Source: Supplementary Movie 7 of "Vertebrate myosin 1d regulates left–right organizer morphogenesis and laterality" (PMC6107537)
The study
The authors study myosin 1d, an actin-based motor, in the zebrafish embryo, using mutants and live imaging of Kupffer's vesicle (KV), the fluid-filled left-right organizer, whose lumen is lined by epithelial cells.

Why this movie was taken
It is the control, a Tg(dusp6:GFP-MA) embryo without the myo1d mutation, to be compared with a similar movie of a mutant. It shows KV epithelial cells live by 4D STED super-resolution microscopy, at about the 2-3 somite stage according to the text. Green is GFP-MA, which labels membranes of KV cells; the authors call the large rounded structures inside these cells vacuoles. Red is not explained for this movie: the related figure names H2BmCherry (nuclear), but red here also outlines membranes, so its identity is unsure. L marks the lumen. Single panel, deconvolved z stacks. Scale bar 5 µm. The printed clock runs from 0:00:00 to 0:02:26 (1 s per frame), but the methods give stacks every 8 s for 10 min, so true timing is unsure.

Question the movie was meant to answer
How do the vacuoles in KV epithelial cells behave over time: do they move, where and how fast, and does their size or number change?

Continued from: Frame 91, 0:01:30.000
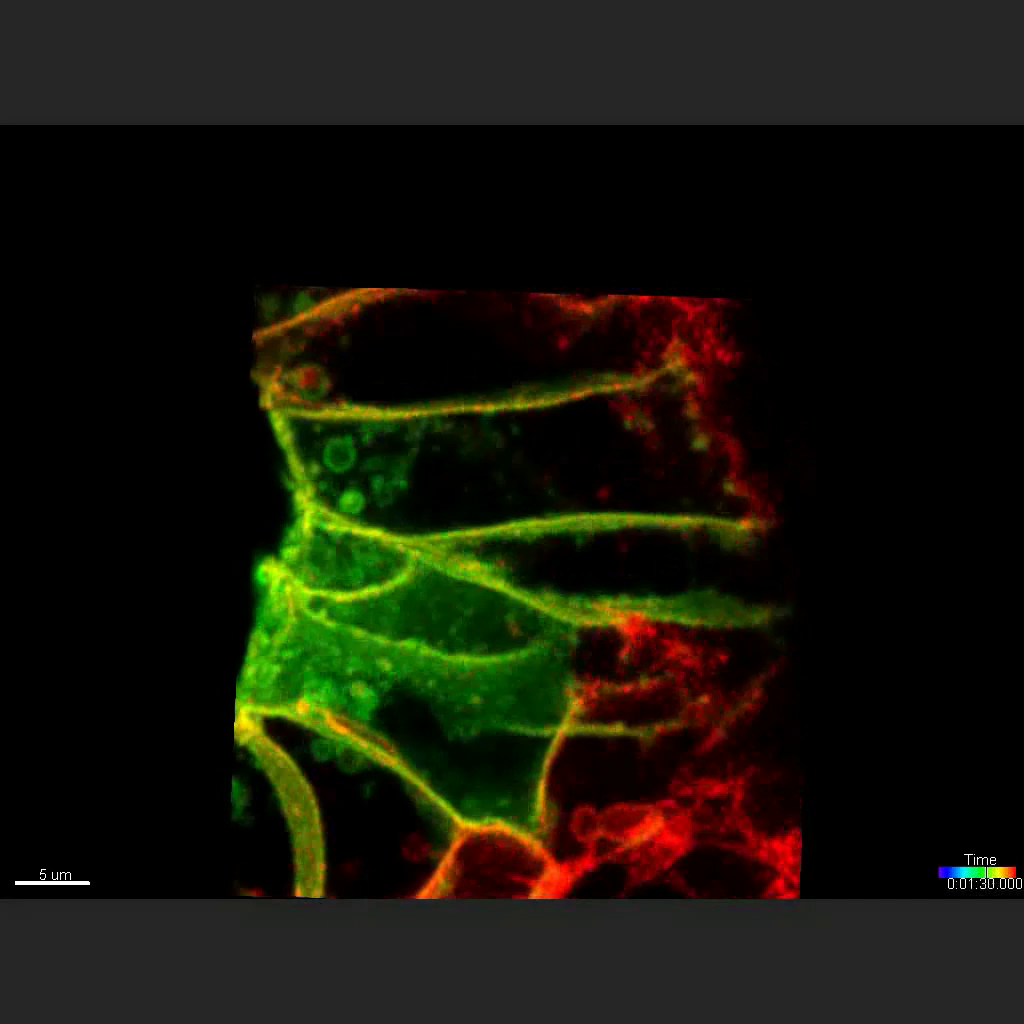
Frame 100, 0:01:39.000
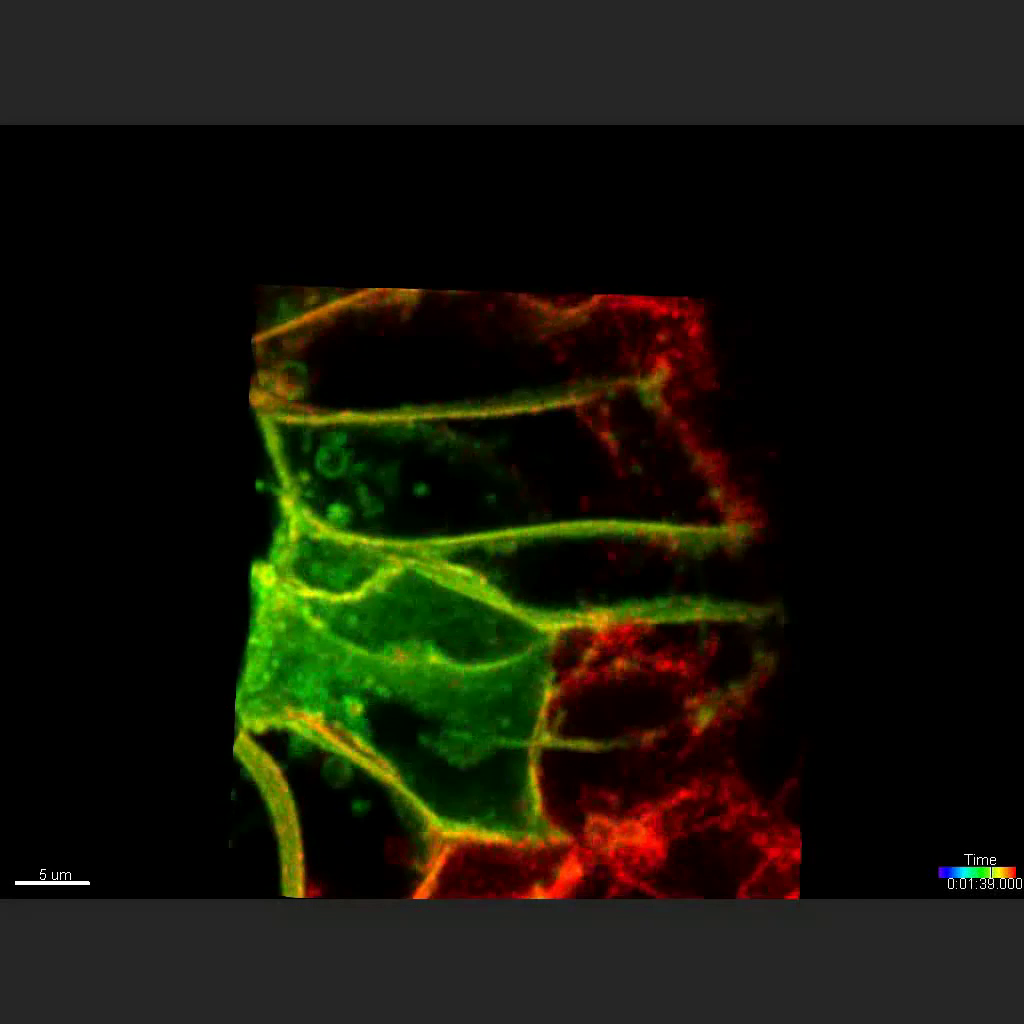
A thin GFP-MA process reaches into the lumen from the junction between the upper cell and the cell beneath it, the first structure seen to cross the apical surface. It emerges as a stub, lengthens to about 2 µm and ends in a small bulb. A cilium fits best, since KV cilia extend into the young lumen in other embryos (PMC10212091); a membrane protrusion or shedding vesicle is not excluded. No vacuole is seen opening there.

The upper cell's 2 µm GFP-MA ring keeps its size but its outline becomes less regular, with small vesicles alongside. The apical membrane draws away again, widening the gap from about 3.0 to 3.4 µm, so any tether is weak. The uppermost cell's ring follows the drift, while the second-marker signal within it turns patchy, through redistribution or depth change.

In the GFP-rich cell, a two-marker vesicle beside the lower lateral membrane flattens onto it, while a deeper one persists. In the lowest cell, small GFP-MA vesicles beneath that membrane give way to a clear ring and a separate vesicle; their identities cannot be traced securely.

In the basal neighbour, the recent ring resolves into two rounded profiles pressed together, then a compact cluster, while the flattened compartment shortens. Repeated contact, fusion or fission could explain this, but the facing membrane flattens too, so a changing section remains a strong alternative.

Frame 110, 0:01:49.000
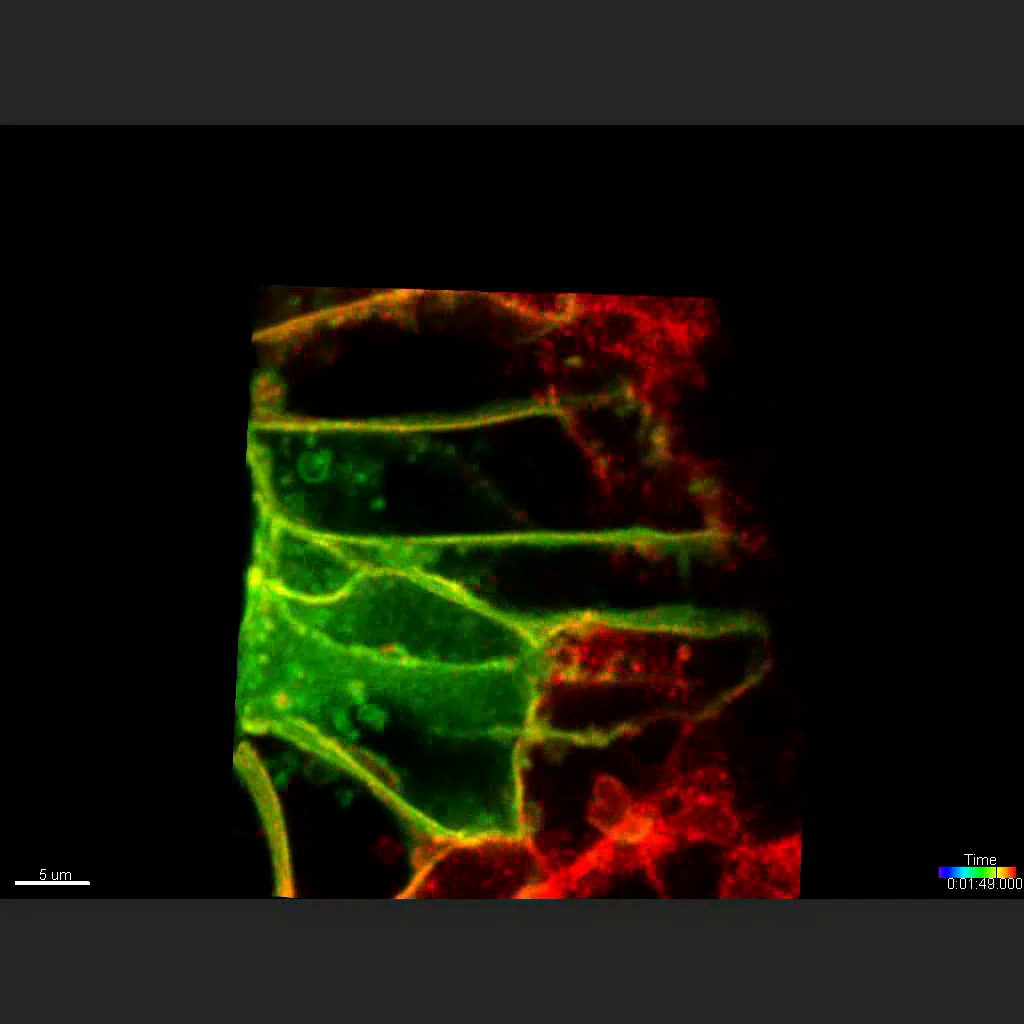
A vacuole-like compartment swells out from the basal membrane of the neighbouring cell, the clearest size change of this interval. Beside the compact cluster there, a small ring rich in the second marker first becomes distinct, then elongates and broadens into a rounded profile roughly 3 by 3.5 µm that touches its base. Membrane infolding, as in bulk uptake, or vacuole fusion could drive this; a folded membrane passing through the imaged depth would look the same, and nearby membranes are rearranging too.

In the GFP-rich cell, a two-marker vesicle leaves the lower lateral membrane near the apical corner: it rounds up, is linked to the membrane briefly by a thin neck, then lies free, about 1 µm away. This looks like budding, probably endocytic, though a vesicle parting from a brief contact would look similar. The deeper two-marker vesicle is still visible, so the two are distinct. Small GFP-MA rings cluster deeper, by local trafficking or entry into view.

Near the lumen, the upper cell's 2 µm GFP-MA ring keeps its size, about 3.6 µm from the apical membrane. The large GFP-MA body below it fades without visibly contacting that membrane, so secretion is not shown. The luminal process shortens toward the junction.

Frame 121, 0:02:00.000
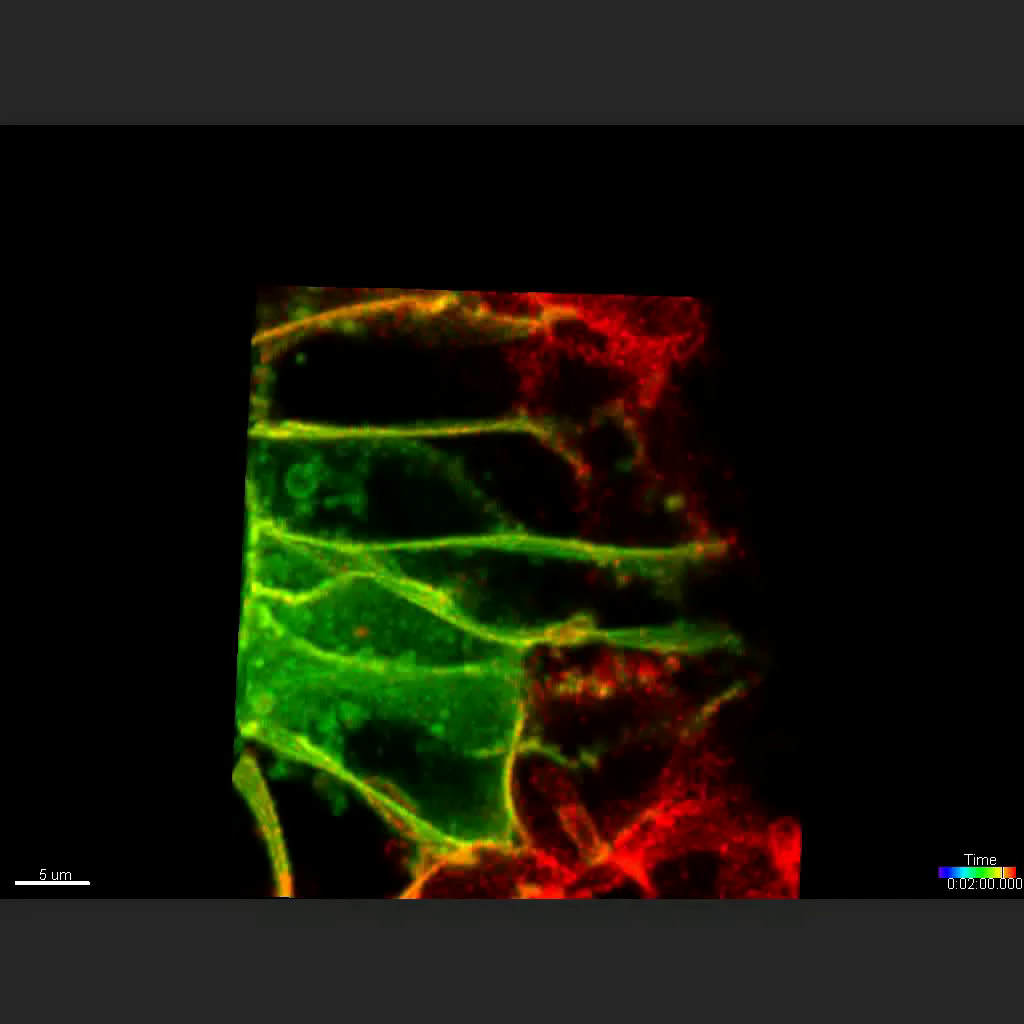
The basal neighbour does not keep the rounded compartment it had just formed: its profile shrinks back toward the basal membrane, then a narrow, double-walled tongue about 5 µm long extends from nearly the same base. Collapse followed by a new infolding or protrusion could explain this, as could changing depth through a folded membrane.

In the GFP-rich cells, a deep second-marker-rich vesicle leaves the lateral membrane between them and moves to about 2 µm from it, into the cytoplasm of the upper of the two. Because this exceeds tissue drift and progresses steadily, local transport is likely, perhaps after endocytosis, though its origin was not seen. The small-ring cluster stays distinct until late, then dims, through trafficking or loss from view.

In the upper cell, the 2 µm GFP-MA ring keeps its size, while vesicles beside it become tubule-like profiles. Drift now carries the apical membranes out of the imaged field: the GFP-rich cells' apices have gone, and by the end so has the stretch opposite this ring. No discharge is seen while that membrane is in view, but from here it can no longer be observed.

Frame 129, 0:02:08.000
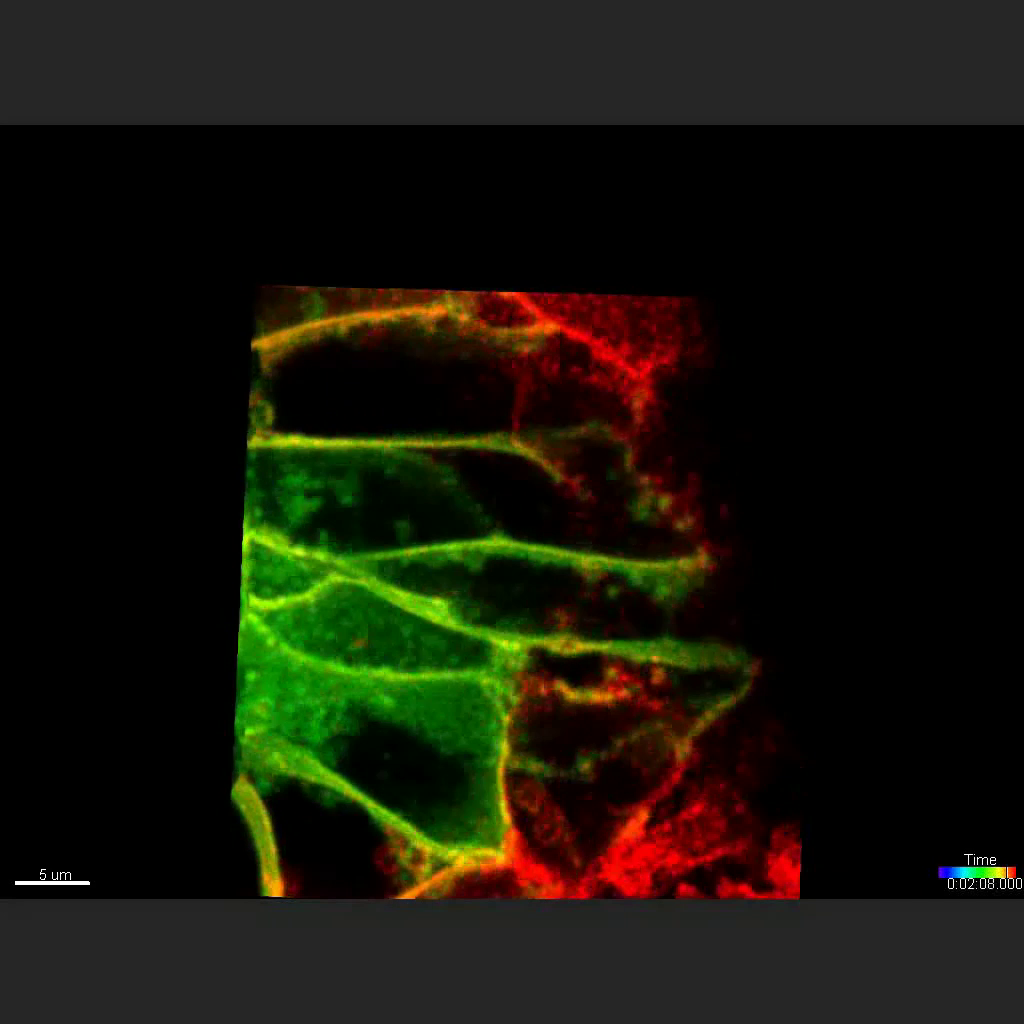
The largest apical vacuole is lost from view, and whether it met the lumen cannot be judged because the apical membrane opposite it has drifted out of the field. In the upper cell, the 2 µm GFP-MA ring keeps its outline through the first half of the interval, with vesicles and tubules against it, then blurs into a diffuse patch in nearly the same place relative to the lateral membranes. Collapse or fusion with neighbouring vesicles could do this, but the GFP-poor zone in the GFP-rich cell, probably its nucleus, widens as internal profiles vanish, so a depth shift is at least as likely.

In the basal neighbour, the double-walled tongue rounds at its tip, then narrows into a faint spindle along the membrane facing the GFP-rich cell. It may be a transient infolding or a tilted fold. Nearby, scattered two-marker fragments consolidate into a curved band, perhaps by merging, while a small ring on the lateral membrane rounds up and fades.

The deep second-marker-rich vesicle now only follows tissue drift, so its excursion has stopped. A small ring becomes distinct in the uppermost cell, cut by the edge of the field.

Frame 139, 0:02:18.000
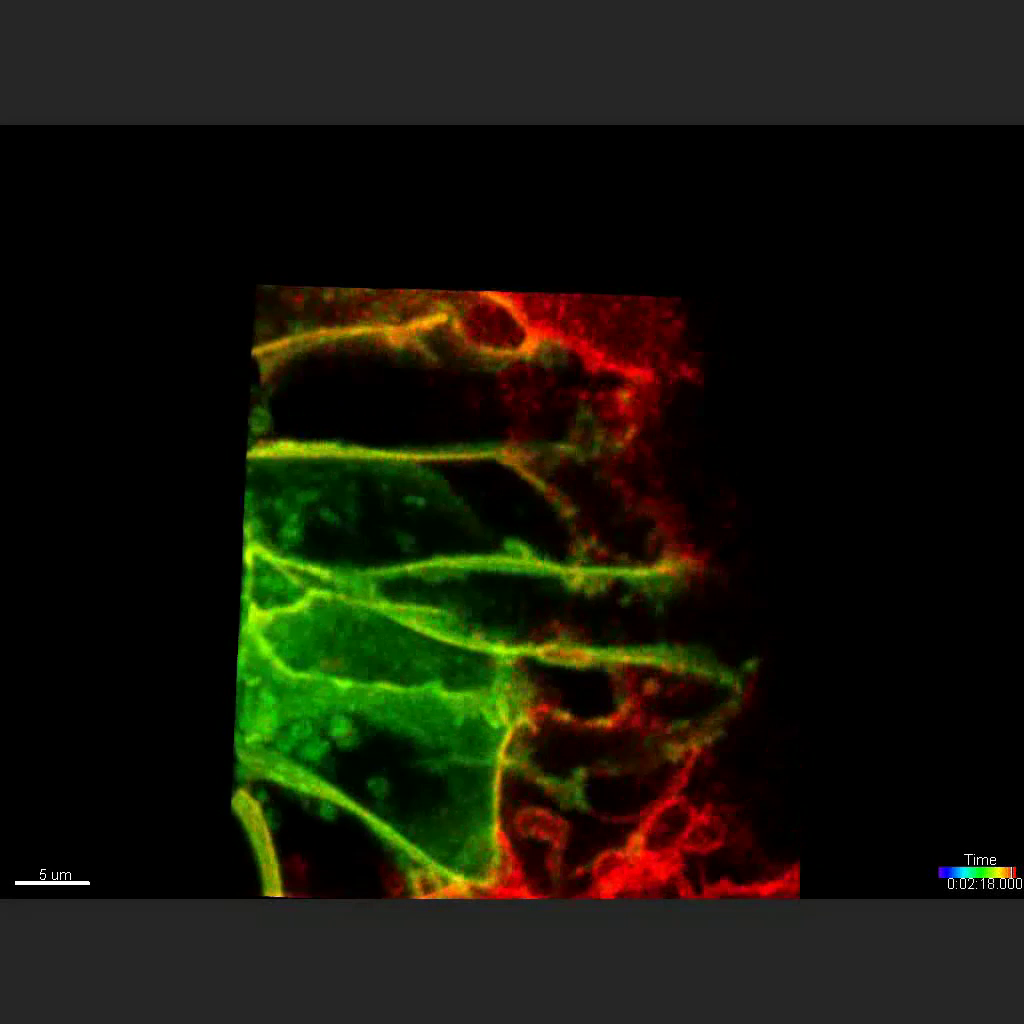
Vacuole-like compartments become more numerous in the GFP-rich cell. Several round GFP-MA bodies, about 1–1.5 µm across, emerge beside its GFP-poor zone, first one, then a cluster with another standing inside the zone. Local assembly or trafficking could gather them, but a faint membrane line crossing the same zone suggests a shifting section. A body inside the presumed nucleus also means this section probably includes cytoplasm over or under it, or that the zone is not purely nuclear.

In the basal neighbour, the faint spindle was not a fading tongue: it persists as a closed, elongated outline, then bends into a hook, as a tubular compartment or tilted fold might. The unlabelled space between it and the next cell deepens from about 2 to 3.5 µm within its curved, second-marker-rich border. Another such compartment rounds up beside the uppermost cell to about 4 µm. Swelling or depth change fits both.

The upper cell's 2 µm ring briefly shows as an irregular profile and then only small vesicles remain. The apical surfaces stay outside the field, so this interval says nothing about discharge into the lumen.

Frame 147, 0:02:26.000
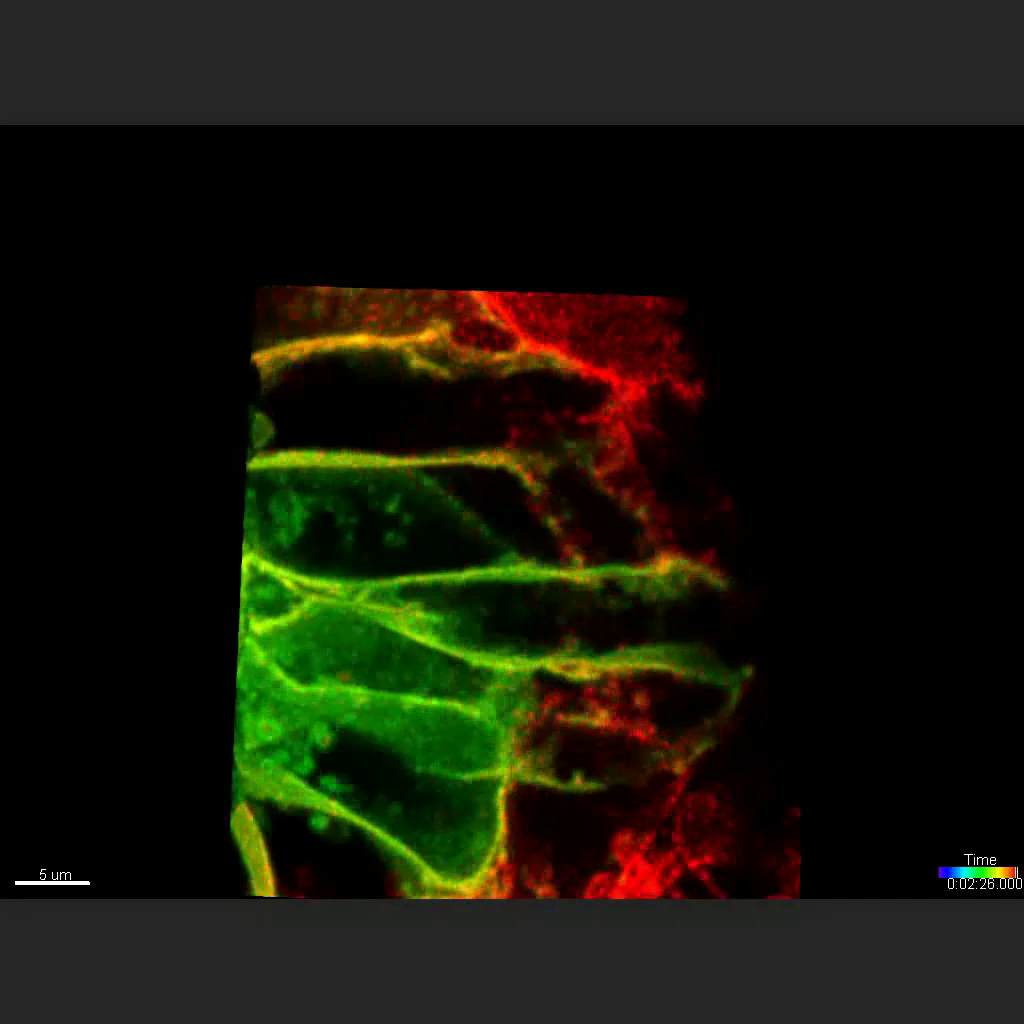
Several vacuole-like compartments that had seemed to swell do not last. The unlabelled space in the basal neighbour keeps its second-marker-rich border at first, then breaks into scattered fragments; the hooked compartment fades, and the one beside the uppermost cell flattens. Collapse is possible, but the faint line across the GFP-rich cell sharpens and runs on into the basal neighbour. A line in the same position was visible there from about 1:18 to 2:00, so the lateral membrane of overlapping cells is probably returning to the section, and depth change is the stronger explanation.

In the GFP-rich cell the round bodies thin out and the one inside the GFP-poor zone disappears, whereas in the upper cell a few rings, about 1 µm across, become distinct. Their number therefore reflects sampling as well as trafficking.

Overall, these control vacuoles mostly shift locally and reversibly; one body leaves a lateral membrane, runs apically and seems to fuse beneath the apex. None was seen to empty into the lumen while the apical membrane was in view. Most changes in size or number remain ambiguous, and the uncertain clock prevents reliable speeds.

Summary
Kupffer's vesicle cells are polarized epithelial cells around a fluid-filled lumen. In other work, ion-driven fluid transport expands this lumen (PMC5800858). GFP-MA outlines their apical and lateral membranes and many internal vacuoles. Vacuoles carrying mainly the second marker lie deeper or basally (0:00–0:37). Most vacuoles shift locally and reversibly: one repeatedly leaves and regains a lateral membrane by 0:37. The exception is a compact two-marker body in the upper cell, which sits on the lateral membrane from about 0:12, comes free at about 0:38, travels about 8 µm apically by 1:07, then joins a fainter vesicle into one larger body (1:08–1:11). A second two-marker vesicle pulls off a lateral membrane near the lumen with a brief neck (1:44–1:47). Two apical GFP-MA rings of about 2 µm succeed each other, the first until about 1:06, the second from about 0:43 to 2:05. Basal second-marker compartments change between rings, chains, tongues and clusters (0:37–2:26), but these may be folded membranes seen at changing depths. A thin process, probably a cilium, enters the lumen (1:33–1:48). No vacuole visibly empties into the lumen, but drift carries the apical surfaces out of the field by about 2:00, so later discharge would be missed.

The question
The movie answers this partly. The vacuoles do move, mostly by a micrometre or two beyond tissue drift and without shared direction. One body makes a sustained apical run from 0:38 to 1:07. If the printed clock is right, it moved about 0.26 µm/s; if the movie spans ten minutes, about 0.06 µm/s; at 8 s per frame, about 0.03 µm/s. The two apical rings stay near 2 µm, so at least some vacuoles are stable in size, and they do not approach the lumen: the first ring's distance from the apical membrane grows from 3.9 to about 5.2 µm, the second's from 2.1 to 3.6 µm (0:47–1:47). The running body roughly doubles in diameter, from 1 to 2 µm, as it joins another vesicle, the best case for growth by fusion. Whether total number or volume changes is not answered, because cell outlines also change as vacuoles appear and vanish. In the companion movie of the mutant, one ring measures about 3.5 µm, but one vacuole per movie cannot establish Myo1d's role. In the slower confocal movie of a control, small rings rest against the lumen border for minutes, so docking may simply be slower than this recording.

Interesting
First, the compact body's path, from lateral membrane to a subapical fusion-like event (0:12–1:11), resembles transcytosis, in which a cell moves membrane from its side to its apex. I am fairly sure of the path, less of the fusion. A photoconvertible membrane label on the lateral surface, with Rab5, Rab11 and microtubule or actin markers, would test it.

Second, the apical rings lag behind the moving apical membrane, with no visible docking (0:00–1:47). I am fairly sure of the widening gap, measured while that membrane was in view; a weak actin tether or none would fit. Three-dimensional tracking with an F-actin label, before and after latrunculin, would tell them apart.

Third, in the uppermost cell a second-marker-rich body moves in and out of a GFP-MA ring's outline (0:19–0:56), approaches again and then stays within it (1:02–1:30 and beyond). Cargo capture, as in a multivesicular endosome, or mere overlap in depth would fit. I am unsure which, and the earlier separations favour caution; orthogonal views and correlative electron microscopy would decide.

